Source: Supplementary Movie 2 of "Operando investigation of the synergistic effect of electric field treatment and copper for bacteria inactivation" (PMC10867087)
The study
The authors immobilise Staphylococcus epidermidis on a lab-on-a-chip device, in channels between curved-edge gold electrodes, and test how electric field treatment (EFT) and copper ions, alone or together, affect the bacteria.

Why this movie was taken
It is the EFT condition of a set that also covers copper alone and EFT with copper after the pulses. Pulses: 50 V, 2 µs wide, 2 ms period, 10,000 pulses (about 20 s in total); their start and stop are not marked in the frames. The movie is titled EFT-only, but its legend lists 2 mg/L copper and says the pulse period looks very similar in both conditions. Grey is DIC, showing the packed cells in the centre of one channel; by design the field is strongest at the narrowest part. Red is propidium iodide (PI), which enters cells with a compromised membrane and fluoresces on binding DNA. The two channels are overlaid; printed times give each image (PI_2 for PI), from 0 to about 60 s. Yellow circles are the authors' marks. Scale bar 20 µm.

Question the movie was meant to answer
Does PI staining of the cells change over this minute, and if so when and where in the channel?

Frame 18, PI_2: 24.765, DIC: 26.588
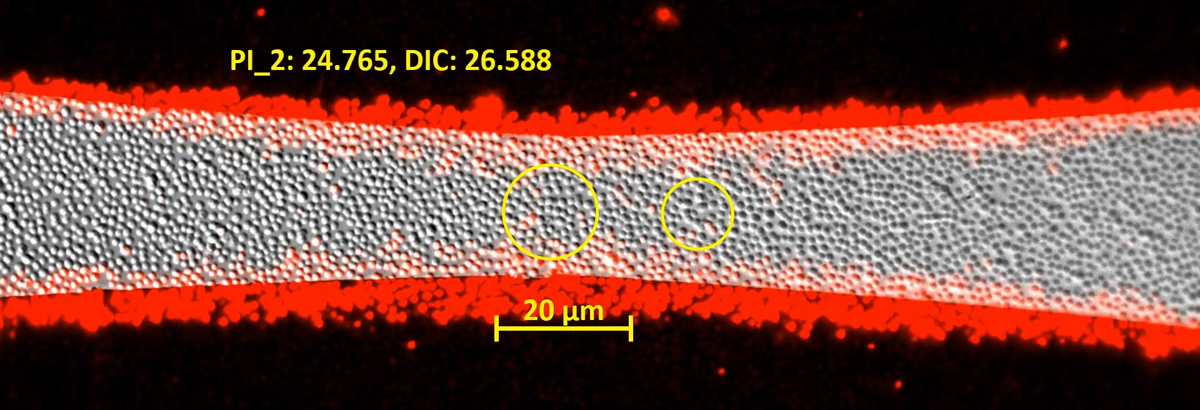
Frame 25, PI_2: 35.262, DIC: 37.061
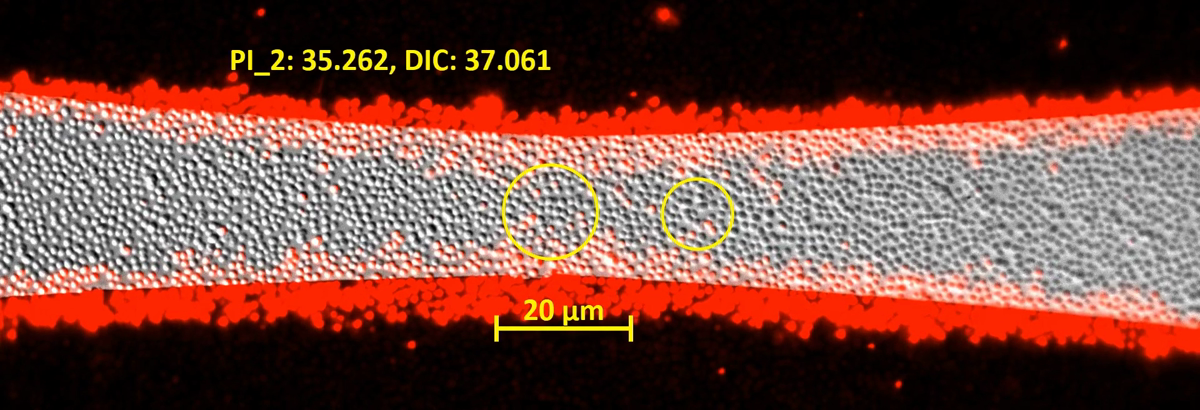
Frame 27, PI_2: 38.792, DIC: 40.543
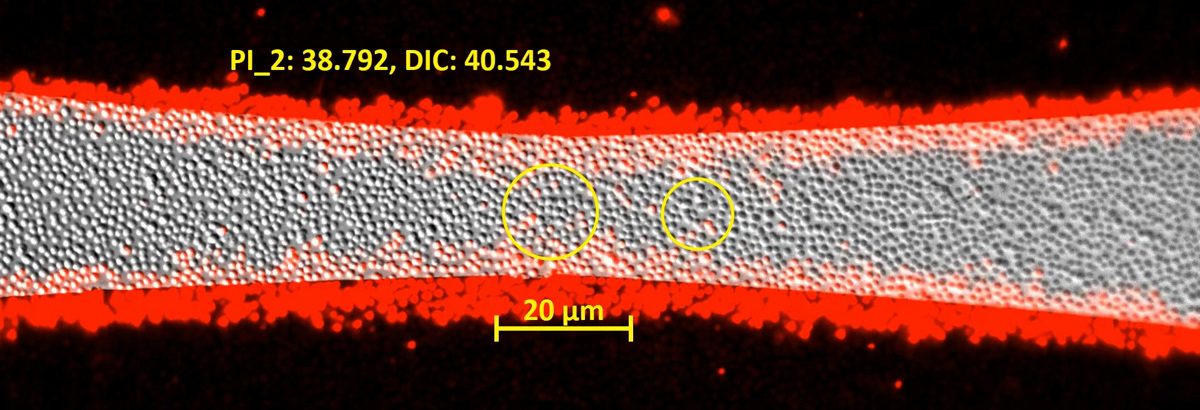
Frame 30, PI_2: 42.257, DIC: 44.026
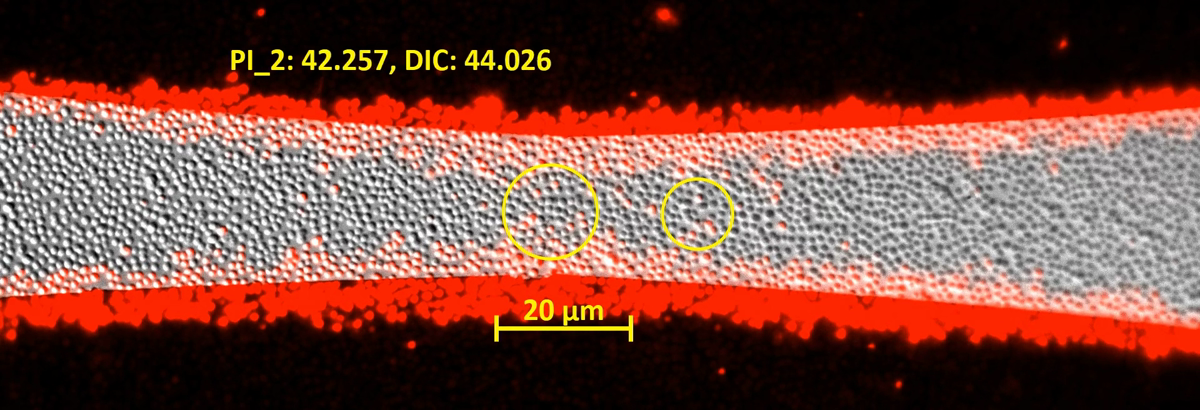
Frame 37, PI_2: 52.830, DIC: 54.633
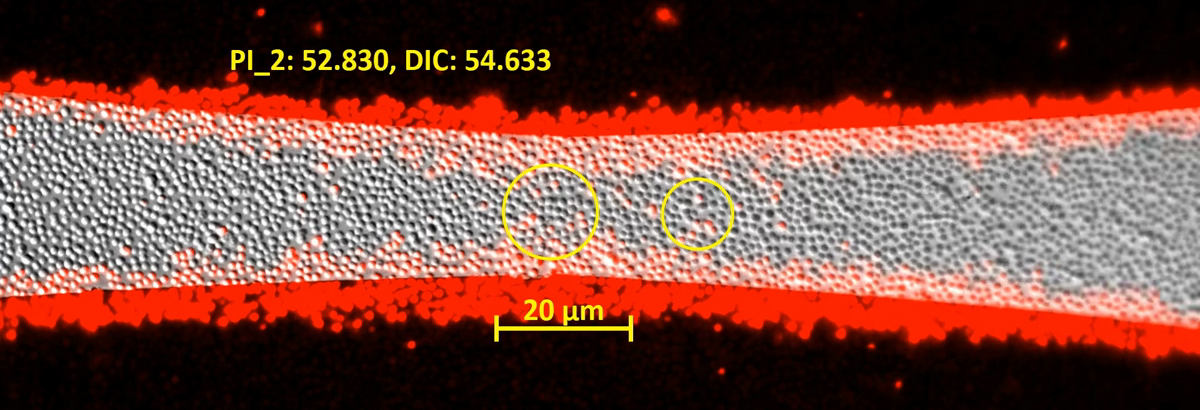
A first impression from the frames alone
Late cells show a silent delay, then fill and level off, suggesting a delayed membrane breach rather than a continuous slow leak. Seen: one coccus in the lower half of the channel beyond the smaller circle shows no PI at 24.8 s, is faint at 28.3 s, clear at 31.8 s, and then changes little to the end. A second, nearer mid-channel, is undetectable at 28.3 s, has a trace at 31.8 s and is strong by 42.3 s. A third, just outside the circle, first shows a trace at about 38.8 s. Their immediate neighbours stay PI-negative. Inference: if all pores opened during the pulses (probably over by 20 to 23.5 s) and leaked at a constant small rate, these cells should brighten gradually from then. A lag followed by filling within one to three image intervals looks more like an event, with the barrier failing or a small pore widening seconds after the field is off. Candidate causes are osmotic or ionic imbalance through ion-sized pores, wall autolysins released from control by depolarisation (loss of membrane energy is known to trigger autolysis in some Gram-positive bacteria), or copper acting on injured membranes, given the ambiguous legend. The notes treated slow entry and late failure as equally likely; the onset shape may separate them.

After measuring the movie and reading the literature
Late-staining bacteria: already the paper's own Figure 4
A few bacteria deep in the channel stay nearly dye-free until after the electric pulses should have ended and then fill with dye over several to tens of seconds, but the clearest of them is the very cell the authors enlarged in another movie and plotted in their paper.

The first reader noticed single cocci deep in the channel that stay free of dye until after the pulses should have ended. All three are real: A first shows at 28.3 s, B at 31.8 s and C at 38.8 s, with dark neighbours and a still image. The quick plateau is not upheld. A still gains after 31.8 s, C is rising at 60 s, and B, which looks flat from 42 s, is partly clipped: unclipped pixels in its enlarged movie reach their final level only near 53 s.

No recording tests the cause: there is no verified copper-free movie after the pulses, pulse times are not marked, and osmosis, autolysins and membrane potential were not measured. What can be tested is shape. In 2 of 3 cells, B and C, a constant leak dating from the pulses misses the trace by about 8%, while a free onset gives 31-33 s and 35.5 s with smaller errors. A was not fitted, and a leak starting near the end of the pulses remains possible there. Nor is the delay clearly silent: the authors' own trace of B creeps to about 9% before it jumps.

The late cells are not a separate class. In the deepest zone 12 of 57 spots begin at 28.3 s or later, and they rise as fast as the earlier ones. New deep staining falls from 11-16 cells in 32 s to 2 in 57 s in the later Movie 3 and 1 in 58 s under copper alone. That fits a weakened state fading after the pulses, but susceptible cells may simply have run out. The copper-only cell and the Movie 3 cells also show a lag and then a rise, so the shape does not point to the field alone.

The paper already has this finding. Supplementary Movie 6 bears the Movie 2 clock, its DIC matches at r = 0.93, and its circled cell is B. Fig. 4c shows it and Cell 3-2 in Fig. 4f plots it, r = 0.994 with my trace. The authors report a slow start and a sharp increase and credit copper acting on field-weakened membranes. The same laboratory has published random late staining under oxidation on this kind of chip.

One mismatch is worth passing on. The text places full staining several minutes after the pulses, but on this clock B breaches about 10 s after they should have stopped, in a recording titled EFT-only. That bears on one cell and does not exclude copper. I did not open the images of Figs 1-3 or the supplementary figures. I score this low because the cell and its curve are in print.

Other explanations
1. Copper acting on its own. For: B is presented as EFT-Cu; 1 of 1 new deep cell in Movie 1 and the Movie 4 cell show a lag. Against: late deep staining is about 10-14 times commoner per second just after the pulses than in Movie 3 with the same copper (one channel, depletion possible); copper alone fills in about 44 s. 15%. Copper acting on field-weakened membranes belongs to the main explanation, with a share I cannot separate from osmotic failure.
2. Constant slow leak hidden by the display threshold. Against in B and C (fits above; kink at 32 s in the authors' trace); not excluded in A, and it could explain B's slow rise to 9%, which may equally be stray light. 8%.
3. Delayed electrochemical oxidation. Same laboratory and organism on gold: random PI onsets after about 30 s and for over 160 s following 5 s of DC (PMC11339917). Against: near the positive electrode only, and with their 2 µs pulses staining was complete in about 10 s. Not tested in these movies. 10%.
4. Focus or encoding change at 42 s. Explains part of the step at 42 s in A, not the onsets at 28, 32 and 39 s. 2%.
5. Background PI-positive cells. 1 per 58 s in Movie 1. 3%.

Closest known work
Nearest is the source, PMC10867087 (opened): the same cell and curve shape, attributed to EFT plus copper. What is left as new is only the timing and title mismatch for that one cell.
PMC11339917 (opened): same laboratory, organism and gold chip; single-cell PI traces with random late onsets under DC oxidation and completion within about 10 s under pulses.
PMC12388641 (opened): E. coli PI-positive fraction rises from 0 to 90 min after PEF; population data.
PMC3720895 (opened): mammalian cells after nanosecond pulses swell and rupture within about 1-2 h; sucrose prevents it.
PMC13628624 (opened): single-cell PI onset and rise times fitted in E. coli and S. aureus during photodynamic treatment; different insult.
PMC6934533 (opened): reversible and irreversible permeabilisation in L. plantarum after PEF; no onset times in the passages read.
PMC12663178 (opened, abstract passage only returned): first-order PI uptake in E. coli after cavitation.

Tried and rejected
Drift or refocus as the source of the onsets. Display threshold hiding a constant leak, rejected for B and C only. Late cells as a kinetically distinct class (same median rise as early cells). Movie 6 as an independent repeat (same cell). Taking Movie 2's flat top for B as a real plateau at 42 s: unclipped pixels in Movie 6 and Fig. 4f still rise to about 53-56 s. A loose difference threshold gave 22 and 109 'new' spots in Movies 1 and 3, mostly faint brightness change, and was replaced by a strict dark-to-red criterion.

